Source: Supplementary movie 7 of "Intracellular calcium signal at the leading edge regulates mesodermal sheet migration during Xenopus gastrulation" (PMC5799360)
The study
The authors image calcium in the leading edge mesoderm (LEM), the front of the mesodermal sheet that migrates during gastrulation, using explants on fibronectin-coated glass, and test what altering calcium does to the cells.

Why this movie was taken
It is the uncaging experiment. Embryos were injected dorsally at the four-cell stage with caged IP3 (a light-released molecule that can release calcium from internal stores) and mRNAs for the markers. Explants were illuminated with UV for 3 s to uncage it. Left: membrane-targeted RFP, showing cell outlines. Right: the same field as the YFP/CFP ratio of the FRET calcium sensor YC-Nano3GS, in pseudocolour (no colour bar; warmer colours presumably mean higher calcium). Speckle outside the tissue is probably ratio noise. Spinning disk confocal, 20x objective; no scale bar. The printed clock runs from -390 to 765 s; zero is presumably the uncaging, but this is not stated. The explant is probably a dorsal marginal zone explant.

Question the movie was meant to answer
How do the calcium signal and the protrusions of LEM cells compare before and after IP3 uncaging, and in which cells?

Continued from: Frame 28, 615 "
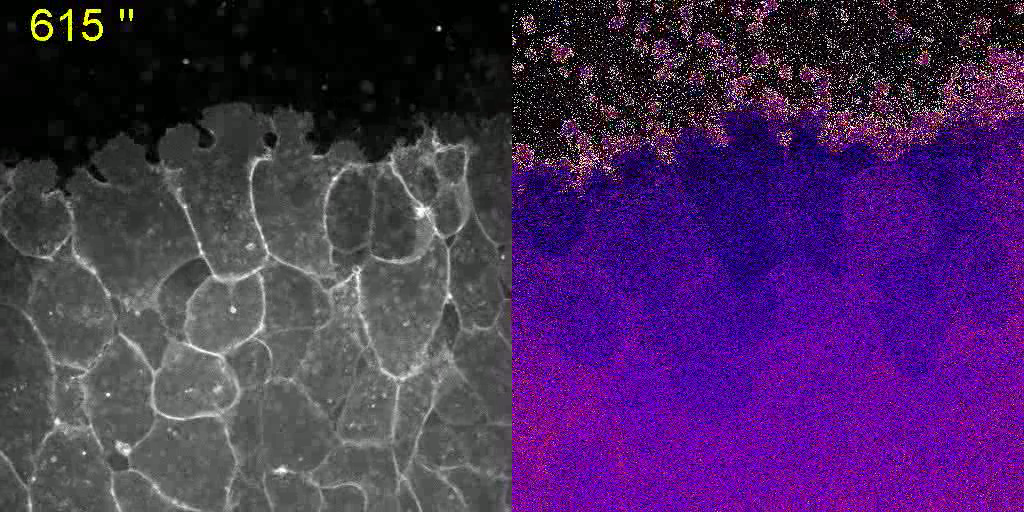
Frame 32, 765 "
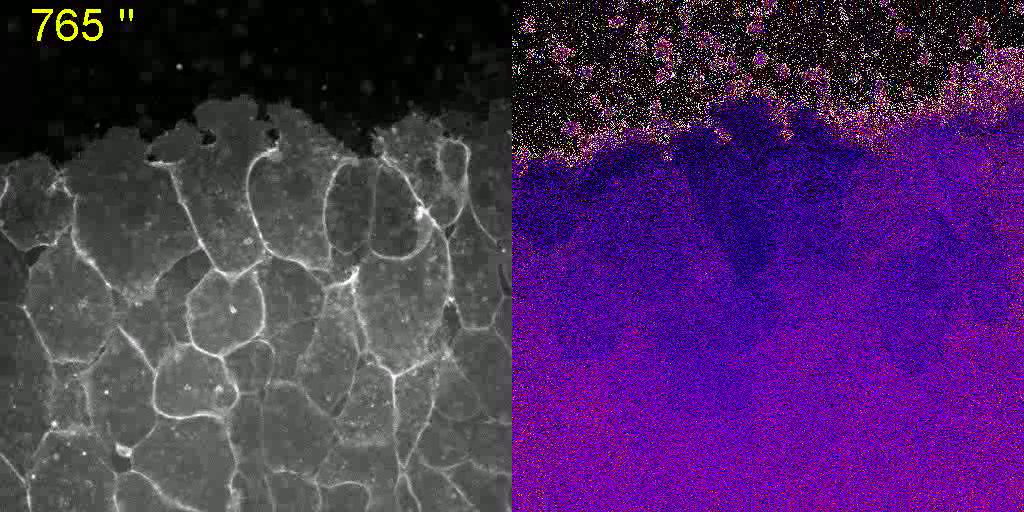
The leading edge mesoderm cells end the movie still spreading, turning separate lobes into broader lamellae. Membrane RFP shows the front cell between the broad and small cells filling its cleft by about 690 s, while the broad cell's side lobe widens until its notch is almost enclosed. The formerly intermediate neighbour's lobe in front of the oval cell merges into its broad, sloping margin. Beside the converging contacts, the recently appeared cell spreads a ragged lamella over free substrate, and the oval cell and its dim partner sit side by side behind a recessed edge. Actin-driven extension between existing adhesions probably fills these gaps, with inserted cells widening the front row.

The broad cell and its neighbour keep a low YC-Nano3GS ratio as they spread, so this extension needs no concurrent large calcium rise. Close to the converging contacts, including the newly spread cell, the ratio drifts up modestly by 735–765 s, making the oval cell stand out less. That may be partial calcium recovery, far weaker than the earlier transients.

The IP3-evoked rise thus lasted minutes, whereas the broadest lobing and spreading followed later. A delayed effect is plausible, but lamellae and a rounded lobe also formed before the flash, and no UV-only control accompanies this movie, so the cause is unresolved.

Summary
Leading edge mesoderm cells crawl on fibronectin as a joined sheet, extending lamellae in front while keeping contacts with followers. Their calcium is regulated largely cell by cell. At -390 s the broad and small front cells had high YC-Nano3GS ratios and the broad cell's neighbour was intermediate; all cleared on separate schedules by about -285 s. The small wedged cell then rose from about -210 s and was declining but still raised at -15 s.

Between -15 and 15 s, a contiguous block from front row to followers rose almost together, most likely because uncaged IP3 opened store receptors. Cells beyond the block rose at the same moment, but only weakly. Most block cells fell steeply by 90–135 s. The broad cell cleared by 210 s and the small cell by about 285 s, and the front cells then stayed low, apart from a modest late drift near the converging contacts.

Membrane RFP shows the front advancing before and after the flash. Contacts largely held, with local gaps opening and closing. Rounded lobes formed before the flash too, but became more widespread from 360 s and partly merged into broader lamellae by 765 s. Near the converging contacts, dim profiles appeared from about -285 s and grew into cells in the front row, probably by radial intercalation, which is known in such explants (PMC11360141).

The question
The movie answers the calcium half clearly and the protrusion half only partly. Before zero, a few front-row cells showed staggered transients (-390 to -15 s), and some followers behind the small cell were moderately raised. At 15 s almost every cell in a block responded, front row and followers alike, with sharp borders against weakly responding cells beyond; 90–285 s shows recovery.

Protrusion responded unevenly. The sheet gained area about 1.7 times faster after the flash than before, but part of that difference comes from withdrawals during the baseline: the broad cell's neighbour collapsed its margin between -60 and -15 s, before any UV, and respread most quickly at 90–135 s as its calcium fell. The small front cell sped up about twofold during 15–210 s and more than threefold after 240 s. The front cell between it and the broad cell kept a similar pace, and the broad cell, among the strongest responders, did not speed up. That fits a cell-dependent or delayed effect, but not a uniform one. Lobed lamellae also form in an unflashed dorsal marginal zone explant from the same study (Supplementary movie 3), and there is no UV-only control here.

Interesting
1. The broad and small front cells, high at -390 s, were also the slowest of the front row to clear after uncaging. They may have more IP3 receptors, slower pumps or more injected material. Confidence is moderate for the pattern, low for the cause. Repeated uncaging with an injection tracer, then with pump inhibition, would test this.

2. Calcium was strongest toward the small cell's rear border during both its spontaneous decline (-315 s) and its evoked one (135 s); the broad cell showed a similar evoked gradient. Stores or entry channels may concentrate there, though cell thickness could distort the signal. Confidence is moderate to low. Volumetric imaging with a calcium-insensitive sensor and an endoplasmic reticulum marker would help.

3. No strong front-row transient appeared from 315 to 765 s, despite several before the flash and frequent ones along the unflashed front of Supplementary movie 3; one follower well behind the front did rise modestly at 585 s. Depleted stores or desensitised receptors could silence front cells, but so could chance. Confidence is low. Longer recordings, UV-only controls and a store-calcium sensor would test it.

4. The front row seems to gain cells near the converging contacts, starting before the flash. Insertion from the layer above would widen the front without any calcium signal. Confidence is moderate; z-stacks through the explant would show where these cells came from.

